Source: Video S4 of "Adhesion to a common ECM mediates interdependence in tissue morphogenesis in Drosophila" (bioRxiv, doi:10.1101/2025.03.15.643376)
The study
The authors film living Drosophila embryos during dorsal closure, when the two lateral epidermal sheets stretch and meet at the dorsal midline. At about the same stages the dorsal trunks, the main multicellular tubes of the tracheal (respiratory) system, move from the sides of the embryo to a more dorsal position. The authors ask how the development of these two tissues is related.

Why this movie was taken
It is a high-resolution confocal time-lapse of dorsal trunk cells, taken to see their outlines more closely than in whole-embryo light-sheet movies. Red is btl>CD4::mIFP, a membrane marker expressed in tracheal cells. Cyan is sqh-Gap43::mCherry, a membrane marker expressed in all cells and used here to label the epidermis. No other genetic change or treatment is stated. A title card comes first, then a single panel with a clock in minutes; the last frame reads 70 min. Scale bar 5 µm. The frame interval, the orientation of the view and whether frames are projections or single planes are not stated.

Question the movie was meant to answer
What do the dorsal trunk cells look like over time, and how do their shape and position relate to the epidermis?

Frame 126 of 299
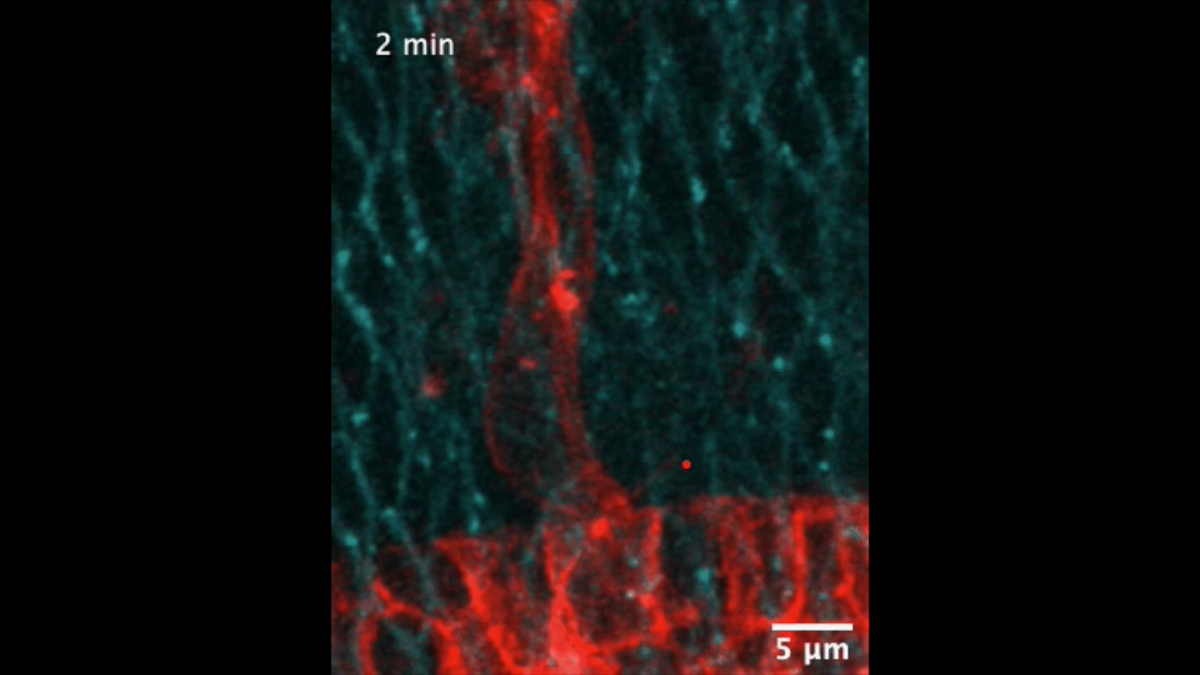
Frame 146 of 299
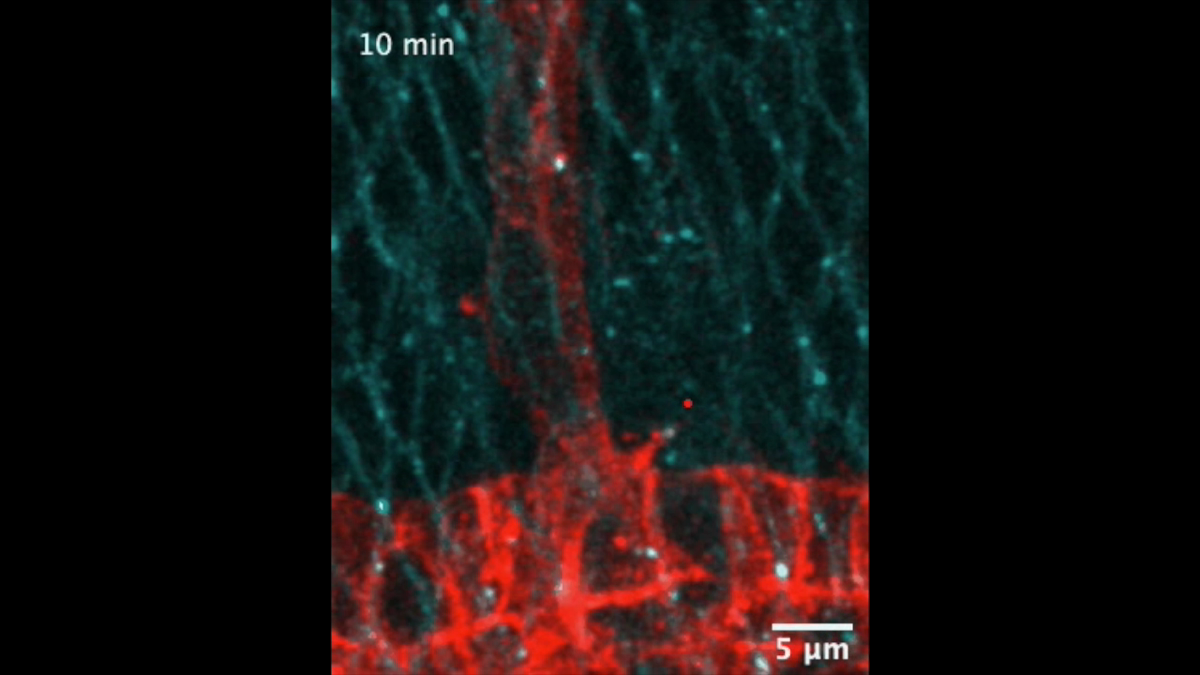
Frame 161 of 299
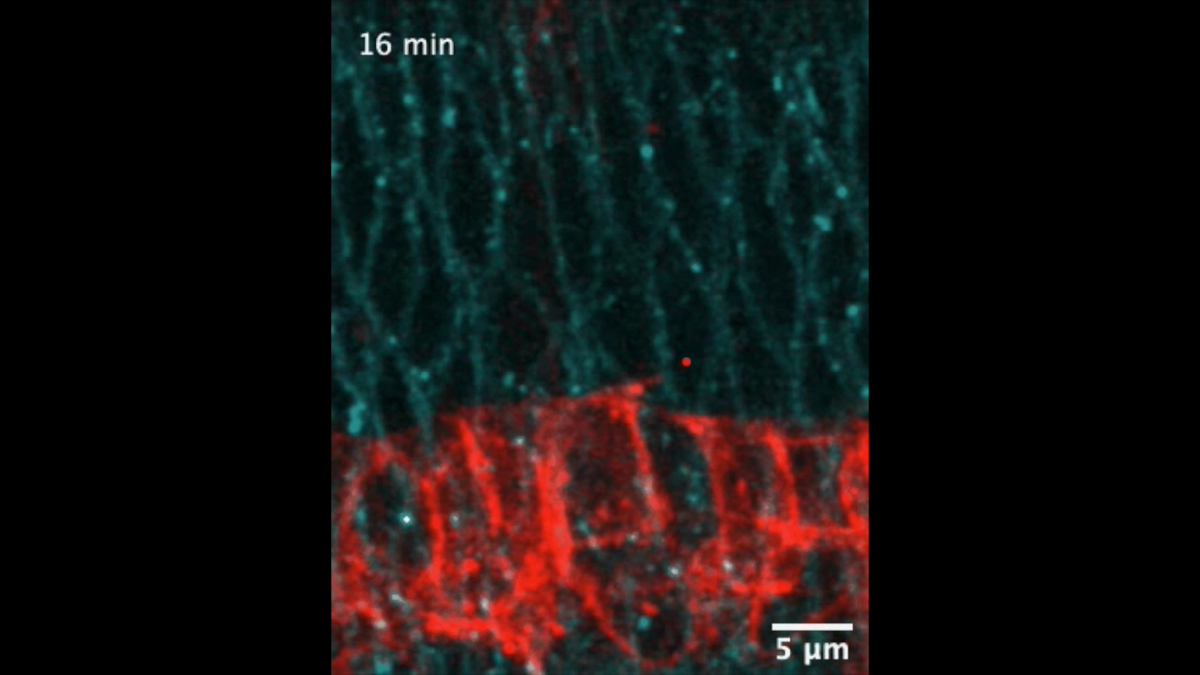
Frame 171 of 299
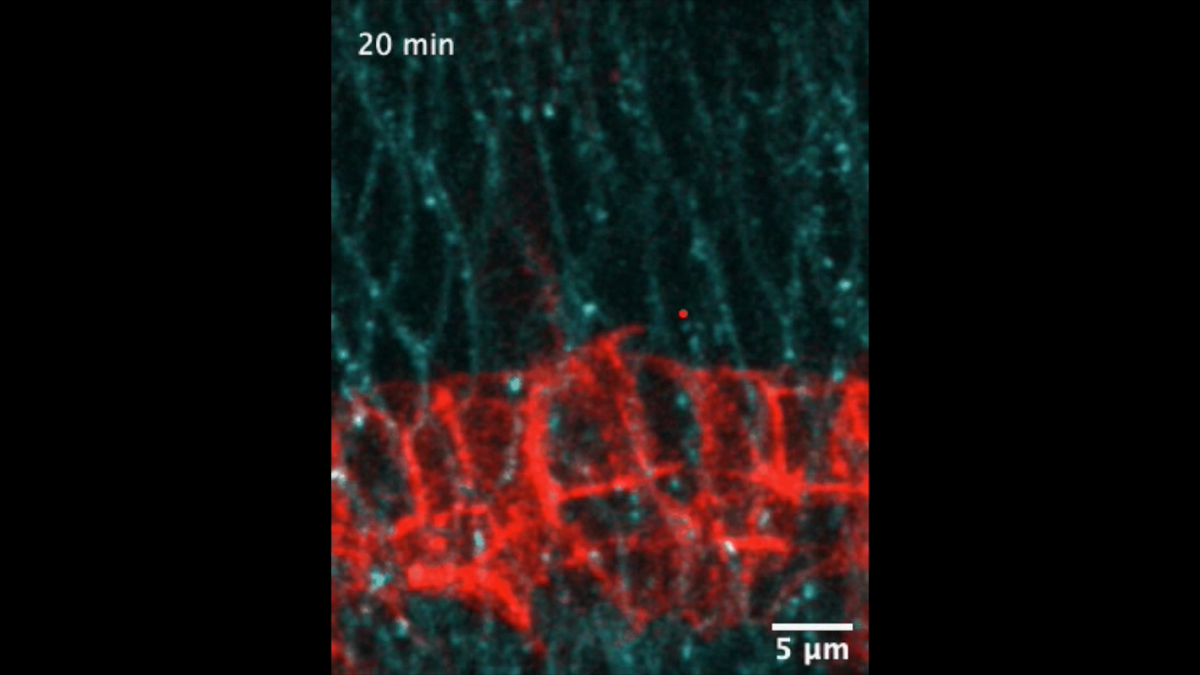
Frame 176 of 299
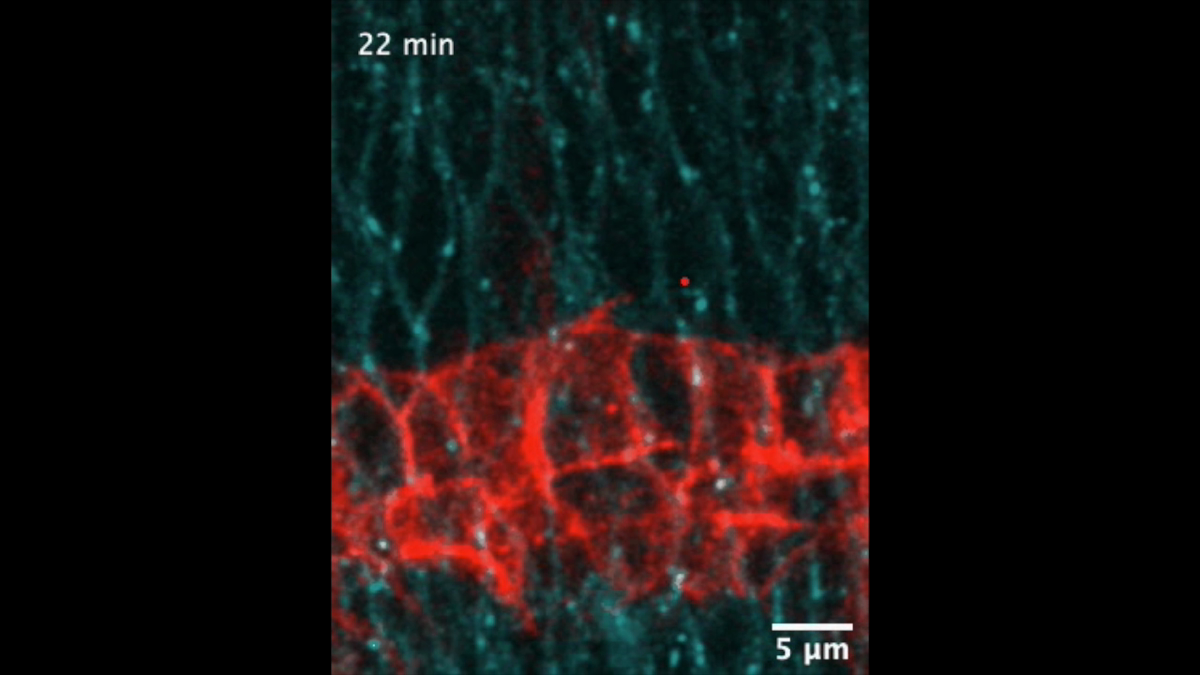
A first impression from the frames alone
One trunk-cell corner stays protrusive for about an hour while each protrusion is rebuilt. Seen: from 2 to about 64 min CD4::mIFP shows a process at the same corner, changing from a faint filament to a cone, a finger, an approximately 6 µm filopodium (28 min), a stub and a finger again, and lost by 66 min. Established: filopodia usually turn over in minutes, and differentiated tube cells are not expected to be as protrusive as branch tip cells. Inference: the site is stable although the filaments are not, so it may be a specialised basal contact or adhesion zone toward the epidermis or the matrix beneath it. Few cells are in view.

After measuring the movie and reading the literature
Air-tube cell corner keeps a changing protrusion
In one fly embryo, one corner of one air-tube cell carried a protrusion in 29 of 36 images over 70 minutes while its length and angle changed; the source paper already describes such "protruding cells" and shows this corner, and whether the protrusion is rebuilt or only reshaped is not resolved.

What could not be tested comes first. At 2-min steps and without z-stacks, replacement of one filament by another cannot be told from one process changing shape, and no tendon, integrin or matrix marker is in this movie. Lengths were read by hand, once.

During dorsal closure the main air tubes of the fly embryo move dorsally with the skin. The first reader saw one trunk-cell corner stay protrusive for about an hour while its protrusion was rebuilt.

The lasting site is real. A ridge filter finds a process at this corner in 29 of 36 images. Because I had aligned the images to that corner, I also searched the whole edge for the best drifting path: from 16 min the corner scores 24 of 28, the next best 12, and shifted controls at most 15. This is one corner in one embryo.

The rebuilding is less certain. The process measured 2.7 µm at 26 min, 6.1 at 28, 1.4 at 30 and 3.6 at 38; it was under 1 µm at 62-64 min and absent from 66 min. But only 2 of 29 successive steps change length twofold, both around the 28-min image, and from 36 to 60 min it could be one finger. The images around these steps match well (red correlation 0.92-0.94), unlike 14-16 min, where focus or projection jumps. The filament at 2-6 min starts left of the corner, the red dot at 28 min is probably a hot pixel, and a neighbour makes filaments too.

Elsewhere, with dorsal branches absent (Video S6), two sites persist above control at every threshold, for example 66 and 52 of 71 images against at most 33, although lasting bumps of the edge may add to this. Filaments there change by eye, as in Video S5; I did not count them.

The source paper reports the core. It names these protruding cells, marks this corner in Fig 3B, shows filopodia beside tendon cells by electron microscopy and recoil after laser cuts, and calls the protrusions "very stable". Fig 3B appears to stop at about 26 min of the movie, just before the largest change. The published version keeps the wording. The first reader's adhesion zone is the authors' hypothesis.

What remains is modest: a length and angle record for one corner, with shortening and loss. Muscle filopodia facing tendon cells decline as integrin attachment matures; applying that here is inference. The next step is faster z-stacks with a matrix marker over many sites.

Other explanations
1. One lasting process that bends, shortens and moves in and out of the imaged depth. For: only 2 of 29 steps change at least twofold, both around a single image; one continuous finger would explain 36-60 min; undeclared z handling; the 14-16 min jump. Against: 26-28-30 min has no global jump; fans differ between successive S6 images by eye. About 30%.
2. Different cells producing protrusions in turn. For: base offset at 2-6 min; neighbour filaments at 32 and 46-56 min, and the 28-min filament also starts slightly left of the corner membrane. Against: base stays beside the same tracked membrane from about 8 to 62 min. About 5%.
3. Random protrusion along the edge. Against: corner 24/28, next best 12/28, null maximum 15/28. Under 3%.
4. Noise, hot pixel or bleaching. The dot is separate. Red intensity fell from about 195 to 142 by 60 min but rose to 151-162 at 62-70 min while the protrusion vanished, so simple bleaching is unlikely; focus could explain the loss. Under 3% for the site, but the loss is unexplained.

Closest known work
Nearest: PMC13260368 (opened, passages; the EMBO Rep 2026 version of the source). Same: cell, site, adhesion hypothesis, same wording "very stable". Left as new: length and angle over the whole movie for one corner, and its shortening and loss by 66 min. PMC6127725 (opened, passages): Drosophila myotube filopodia facing tendon cells fall in number and length from stage 15 to 16 through integrin signalling; similar target and late loss, but muscle, longer times, GFP-actin and many filaments. PMC9203819 and PMC5030081 (not opened, abstracts only): cytonemes of larval air-sac cells, a signalling role in a different tissue.

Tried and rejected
Dot as filopodium tip: rejected, it is in all 36 time points. Simple bleaching as cause of loss: not supported. Random edge activity: rejected by the drifting-path search, run because fixed windows favour a hand-aligned corner. In that search the corner path's hits at 66-70 min lie about 2 µm away and are not this protrusion by eye. S6 fraction-of-frames profile: unusable because sites drift. S6 scale bar not read, so no lengths. Searches returned no other report of trunk-cell protrusions than the source's published version; they cover only openly licensed titles and abstracts.

